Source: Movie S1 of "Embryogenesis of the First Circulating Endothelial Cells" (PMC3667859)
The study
The authors film living transgenic quail embryos, cultured outside the egg, to examine endothelial cells and their behaviour during early vascular development, around and after the onset of blood flow.

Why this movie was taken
It is a fast recording of one local region, an extra-embryonic capillary bed in an untreated Tie1-YFP embryo at stage HH16, when blood is already flowing. The transgene Tg(tie1:H2B-eYFP) puts YFP in the nuclei of cells with Tie1 promoter activity: endothelial and endocardial cells, though early blood stem cells can also express Tie1. Each bright spot is therefore a labelled nucleus; unlabelled cells and vessel outlines are not shown. Single grey-scale wide-field fluorescence panel, about 825 × 675 µm. The printed clock runs from 0.0 to 17.5 min. The stated rate is 59 frames per minute (about 1 s apart), but this file has only about 345 distinct frames, or roughly 3 s apart. Scale bar 100 µm. The round badge at top right is a logo.

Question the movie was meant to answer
How do the Tie1-YFP labelled cells in this vascular bed behave over seconds to minutes?

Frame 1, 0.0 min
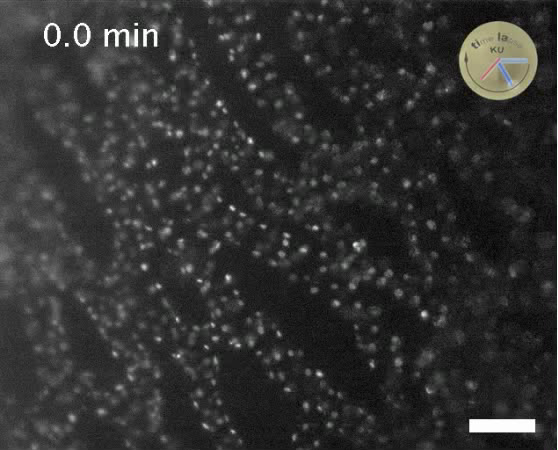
Endothelial cells here form a capillary plexus in the extra-embryonic membranes, a honeycomb of thin-walled tubes wrapped around avascular islands of tissue. By HH16 the heart drives primitive erythroblasts through this network, and in other work on avian yolk sac the resulting shear and pressure help remodel it into arteries and veins. The endothelium must therefore stay a sealed, adherent lining while its cells remain free to migrate and rearrange, usually over tens of minutes to hours.

The H2B-eYFP reporter marks nuclei of Tie1-active cells, so the plasma, the junctions and any unlabelled blood cells stay invisible. At the start, hundreds of labelled nuclei already populate broad, interconnected bands that leave unlabelled gaps, probably the intervascular islands, so the plexus is established. Along several gap margins, narrow bright nuclei line up in rows, as expected of flattened endothelial cells seen edge-on in a vessel wall, whereas rounder nuclei between them probably lie face-on in the tube roof or floor. Blurred ones are likely out of focus.

One still image cannot show flow, or tell a wall cell from a labelled cell inside the lumen. Filming every few seconds can: anchored cells should barely shift, crawling cells should creep, and cells carried by blood should jump or vanish between frames.

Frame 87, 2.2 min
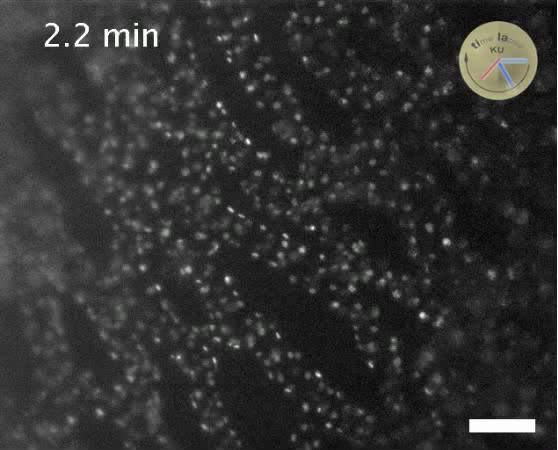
Over these two minutes the endothelium stays an anchored lining while labelled cells rush past it. Most nuclei keep their neighbours, and the rows along the avascular islands remain intact. They shift together by only about 2 µm, so the membrane carries its cells along, probably through tissue strain or pulsation. This fits firm adhesion to neighbours and matrix, and any crawling at typical endothelial speeds would hardly register yet.

Against this lining, about a dozen bright objects each appear for a single frame, about 3 s, and are gone in the next. The clearest are an elongated patch near the smaller island at 0.1 min and a very bright pair of objects between two islands at 0.9 min. Wall cells cannot arrive and leave that fast, and the surrounding nuclei stay in focus, so blood is probably carrying Tie1-positive cells, some single and some in small groups. Their paths fall between frames.

Beside one island, a nucleus brightens progressively in place from about 1 min and becomes compact. Condensing chromatin could concentrate H2B-eYFP, but no division is visible, and a change in depth is simpler.

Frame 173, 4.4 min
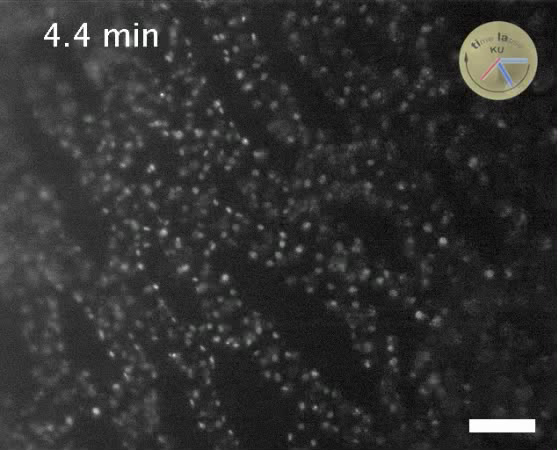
The endothelium continues to behave as one adherent sheet, while labelled cells keep flashing past in the lumens. Nuclei across the bed drift the same way by about 4 µm, yet the rows along the avascular islands keep their order and close pairs stay together. Such shared displacement reports membrane strain or whole-embryo drift. Displacement relative to neighbours is only about 1.5 µm, too small to claim as crawling.

About ten clear objects again appear for one frame only, for example near 3.0, 4.0 and 4.1 min, some of them smeared or arched as if moving during the exposure. Carriage by blood fits best, because nothing in a wall could come and go within about 3 s.

One compact, brilliant nucleus in the central band becomes rounder and dimmer beside the same neighbours, and no daughter pair is resolved. In a nearby cluster, several nuclei form a hazy patch that keeps its place for at least half a minute. That is too long for a cell sweeping past, so defocus and overlap, probably from tilting of the membrane, explain it better than cells loosening from the wall.

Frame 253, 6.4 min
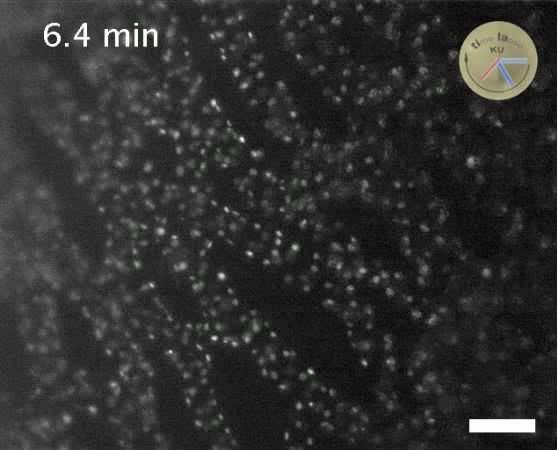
One labelled cell now travels slowly enough to be followed, while the endothelium around it stays an attached lining. From 6.1 to 6.4 min a small bright nucleus moves stepwise along the vascular band between two islands, covering about 80 µm in 20 s. It averages about 4 µm/s but nearly stops for some 6 s before advancing again by 15–25 µm per frame. Endothelial crawling is far slower, and cells carried freely would cross between frames, so the cell probably rolls or tumbles along the wall, with brief adhesion slowing it.

Faster passages continue: at 5.0 min a brilliant object about 20 µm long sits in the crowded band for one frame, and about eight others do the same elsewhere.

Wall nuclei drift together by about 5 µm, and a tight trio beside the large central island keeps its spacing and order, as cells tied by junctions and matrix would. In the central band, the hazy cluster separates into distinct nuclei at the same site, which supports defocus. A bright nucleus across the bed fades gradually to a remnant, so changing depth is likelier than sudden detachment.

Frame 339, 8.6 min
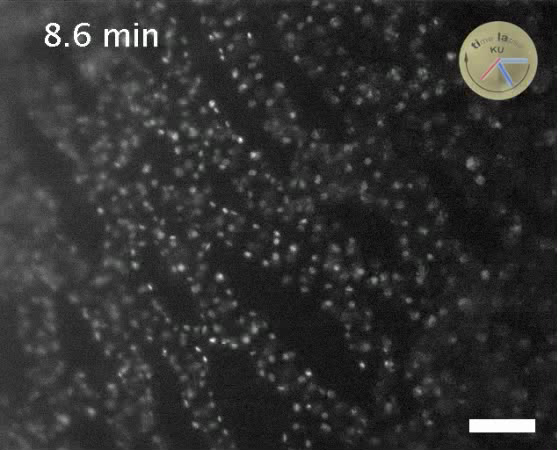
A labelled cell arrives from the lumen and sticks to the vessel wall. At the margin of the bed, a bright nucleus absent until then appears at about 8.0 min, and 3 s later one lies some 35 µm away, touching a resident wall nucleus. Over the next 20 s it settles against that nucleus, and the pair then keeps well over half as much signal again as the resident alone. A move of about 10 µm/s is too fast for crawling, and no division figure precedes it. The cell was therefore probably carried or rolled in by blood and arrested by adhesion, although its path before 8.0 min is not seen.

More than ten other objects appear for one frame and vanish, including a hazy one at 7.7 min, so most labelled passengers do not stop here.

The rest of the endothelium stays attached, sharing a slower drift of about 3 µm. Across the bed, a compact nucleus 25–30 µm from a large isolated one becomes obvious toward the end. It was already faint at the same place at the start and brightens gradually over more than a minute, as expected of a resident nucleus coming into focus.

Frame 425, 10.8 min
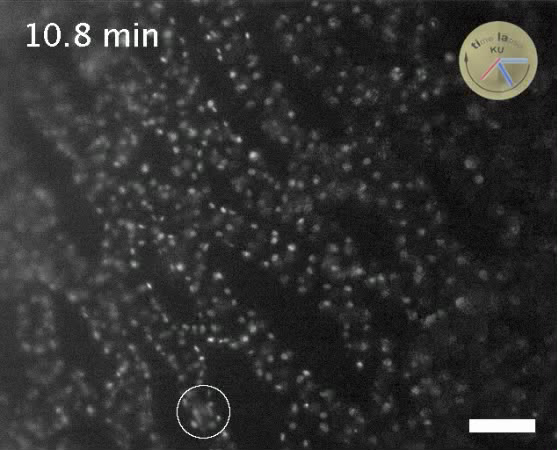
Against the anchored lining, a group of labelled cells is caught passing through a vessel lumen. A hazy clump of nuclei roughly 40 µm across fills a narrow branch between two avascular islands, circled by the authors. One frame earlier, about 3 s, the branch showed only its wall nuclei. Crawling or division could not build this so fast, and nearby nuclei stay sharp, so defocus is unlikely. Carriage by blood as a loosely held aggregate fits best. The cells could be detached endothelium or Tie1-positive blood progenitors.

A similar clump about 30 µm long lies in a neighbouring branch at 9.0 min for a single frame, and the separate wall nuclei are back 3 s later. Compact single objects also flash past, for example twice more near 9.0 min and at 10.2 min. Labelled cells thus seem to circulate both singly and in groups.

The cell that stuck to the wall at the margin of the bed is still there, now as a second nucleus partly separating from the resident one. Adhesion can therefore hold a passenger for minutes. Wall nuclei share a drift of only about 2 µm.

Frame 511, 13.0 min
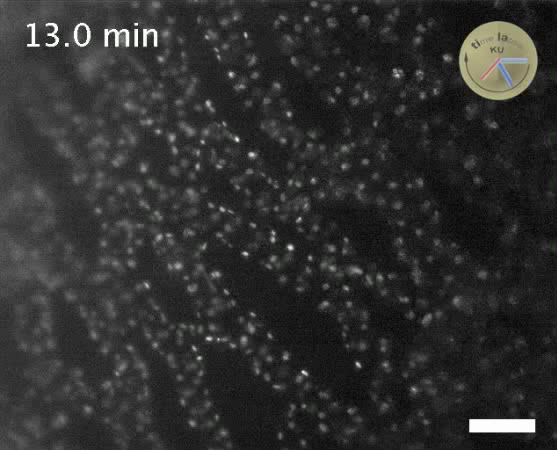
Blood sweeps the labelled clump out of its branch and through the network. In the next two frames the authors circle a similar haze first about 260 µm away, then about 110 µm farther on, and by 11.0 min it has left. If these are the same cells, they travel at 35–85 µm/s or more, since the straight line is the shortest route. No wall cell could crawl like that, and the branch shows its separate wall nuclei again within 3 s.

The cell that arrested at the margin of the bed at 8.1 min probably lets go. Its nucleus lies about 20 µm from the resident one at 11.7 min and is gone by 12.2 min, after nearly 4 min of contact.

The compact nucleus beside the large isolated one dims but keeps its place to 13.0 min, so it is a resident changing depth. Far from the circled branch, another stationary nucleus resolves into three or four bright spots, which could be condensing or fragmenting chromatin.

At 13.0 min a streak roughly 50 µm long lies along a vessel beside the large central island, probably a labelled cell moving during the exposure. The wall rows persist, sharing about 3 µm of drift.

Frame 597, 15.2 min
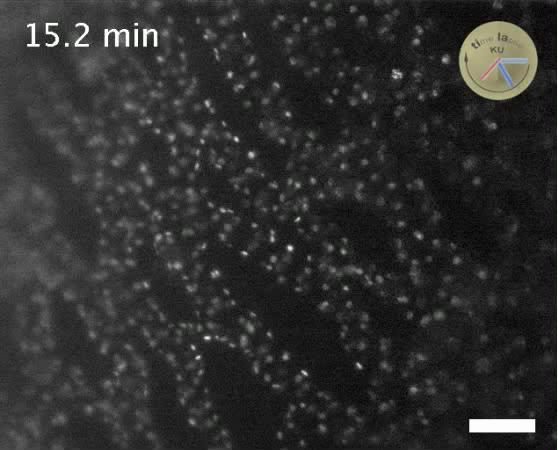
The anchored endothelium barely changes, while labelled cells continue to pass through its lumens. The streak beside the large central island is gone in the next frame, and the nuclei flanking it keep their places. That favours a cell carried along the lumen, since an elongated wall nucleus would have persisted, though one streak gives neither reliable speed nor direction.

About ten more objects each last a single frame, among them compact ones at 13.1 and 14.4 min, a hazy patch at 13.8 min and a small group beside the large central island at 14.0 min. Passage is thus a regular feature of this perfused bed, with no burst or pause. It does not by itself show shedding, because the cells may come from elsewhere.

Wall nuclei now share only about 1 µm of displacement. The close pairs and the rows along the islands keep their order, as expected if junctions and matrix hold the cells against flow. No division is resolved. Across the bed, a bright oblong nucleus dims gradually around 14 min and others sharpen by 15.2 min, probably through shifts in depth. The spotted nucleus far from the circled branch brightens further without moving.

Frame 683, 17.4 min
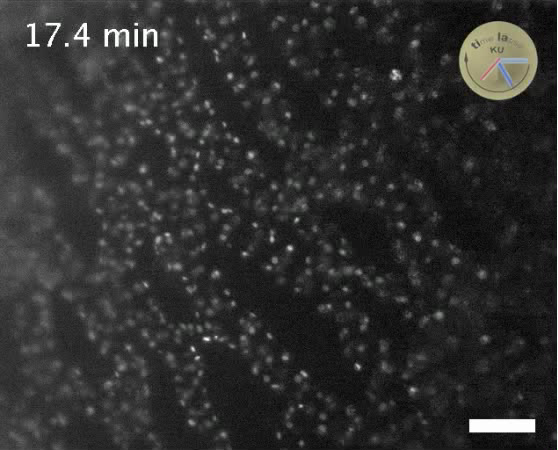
A labelled cell leaves the wall while others stream past the anchored lining. Since at least 15.2 min a nucleus has lain against a wall nucleus beside a small gap in the crowded band. From 16.3 min it creeps away, then speeds up, covering about 40 µm in 30 s before it vanishes at about 16.8 min. The wall nucleus stays. This looks like adhesion yielding to flow, with the cell rolling before release. It could be endothelium detaching or a passenger that had paused there; the movie does not show which.

Two aggregates also pass, each in a single frame. At 15.9 min a hazy clump about 40 µm long fills the branch that was circled earlier, and at 16.6 min a rounded one about 30 µm across appears beyond the smaller island. Nuclei around them keep their positions and sharpness, so a general focus change cannot explain them, and wall cells could neither gather nor disperse within 3 s. Carriage by blood fits best.

Wall nuclei shift together by about 1 µm and keep their order along the islands, so any shedding has left no visible gap. The bed seems to hold a majority fixed in the wall and a mobile minority that passes, pauses or rolls.

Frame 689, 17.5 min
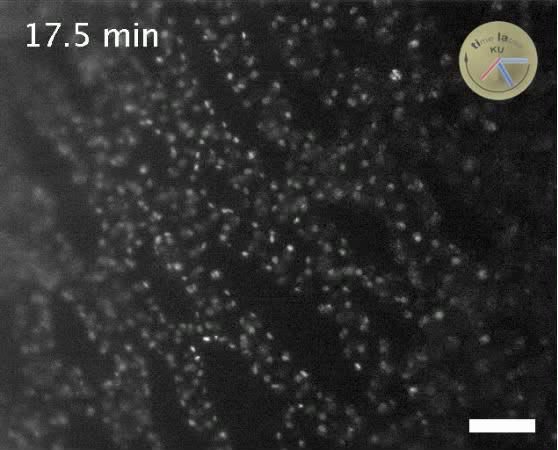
The endothelial lining does not visibly change over these last few seconds. Wall nuclei move together by about a micrometre at most, with pairs and rows along the avascular islands intact, so on this timescale the Tie1-positive wall cells are effectively stationary, consistent with junctions and matrix holding them against flow.

Faint oblique smears cross the vascular band above the small island for a single frame, then vanish while the nuclei around them stay put. Labelled cells swept along the lumen during the exposure could leave such a trace, like the streak at 13.0 min, but these are close to image noise, and I would not count them as a passage. No new clump lodges here.

The movie thus ends with the wall cells anchored and a mobile minority that has kept passing throughout, mostly at the speed of blood, with a few cells slowed or held by the wall. Whether those are shed endothelium or blood progenitors stays open, since a nuclear marker shows neither their origin nor their fate.

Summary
Endothelial cells line a perfused capillary plexus, and adhesion to neighbours and matrix probably holds them in place against flow. From 0.0 to 17.5 min, most Tie1-YFP nuclei keep their neighbours and their rows along the avascular islands. They share a drift totalling about 20 µm, rising from about 2 µm to 5 µm per two minutes by 6.4 min and falling to about 1 µm at the end, so the membrane or embryo moves. Movement relative to neighbours is only about 1.5 µm per two minutes, so independent crawling is not resolved, and neither is division.

Past this fixed lining, labelled cells flow throughout the recording. About five clear objects a minute appear for a single frame, about 3 s, and vanish. Some are single nuclei; others are hazy clumps about 30–40 µm across, as at 9.0, 10.8, 15.9 and 16.6 min. The clump circled at 10.8 min is circled again in the next two frames, about 260 and then 110 µm farther on. A few cells interact with the wall: one moves stepwise at about 4 µm/s from 6.1 to 6.4 min, one arrives at about 8.0 min and stays against a wall nucleus for nearly 4 min, and one leaves a wall nucleus at 16.3–16.8 min. The wall shows no visible gap afterwards.

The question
The movie answers largely. Most labelled cells are stationary in the wall over seconds to minutes: compare the rows and pairs at 0.0, 4.4, 10.8 and 17.5 min, allowing for shared drift. A mobile minority passes through the lumens, mostly too fast to follow at one frame per 3 s. The best evidence is the circled clump in three successive frames near 10.8–10.9 min, the bright pair at 0.9 min and the clump at 16.6 min; the cells at 6.1–6.4, 8.0–8.3 and 16.3–16.8 min show slow movement, arrest and departure. Carriage by blood is inferred, because flow itself is unlabelled, but nearby nuclei stay sharp and no wall cell moves so fast. The movie does not show whether these cells are shed endothelium or Tie1-positive blood progenitors, where they came from, or whether any joins the wall permanently.

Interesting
1. Labelled cells seem to travel as aggregates, twice through the same branch (10.8 and 15.9 min). They could be detached endothelial sheets that keep their junctions, or clusters released from blood islands. I am fairly confident that clumps pass, but not of their identity. Filming with a plasma dye, then staining captured clumps for VE-cadherin, Runx1 and CD45, would help.

2. Passengers move at very different speeds: the circled clump at 35–85 µm/s or more, the stepwise cell at about 4 µm/s, and the arrested cell hardly at all for minutes. This resembles the rolling and adhesion of leukocytes, and selectins or integrins could be responsible, though narrow branches or slow local flow could contribute. Confidence is moderate for the behaviour and low for the mechanism. Faster confocal imaging with flow tracers, with integrins or selectins blocked, could separate these.

3. A nucleus far from the circled branch stays in place but becomes three or four bright spots, clear by 11.0 min and brightest from about 14.6 min to the end. Gradual change in a fixed position argues against an aggregate lodging from the blood. It could be fragmenting chromatin in a dying cell, mitotic chromatin, or clumped chromatin coming into focus. Confidence is low. Z-stacks with annexin V or active caspase-3 staining would test apoptosis, and longer filming would show whether it is cleared.

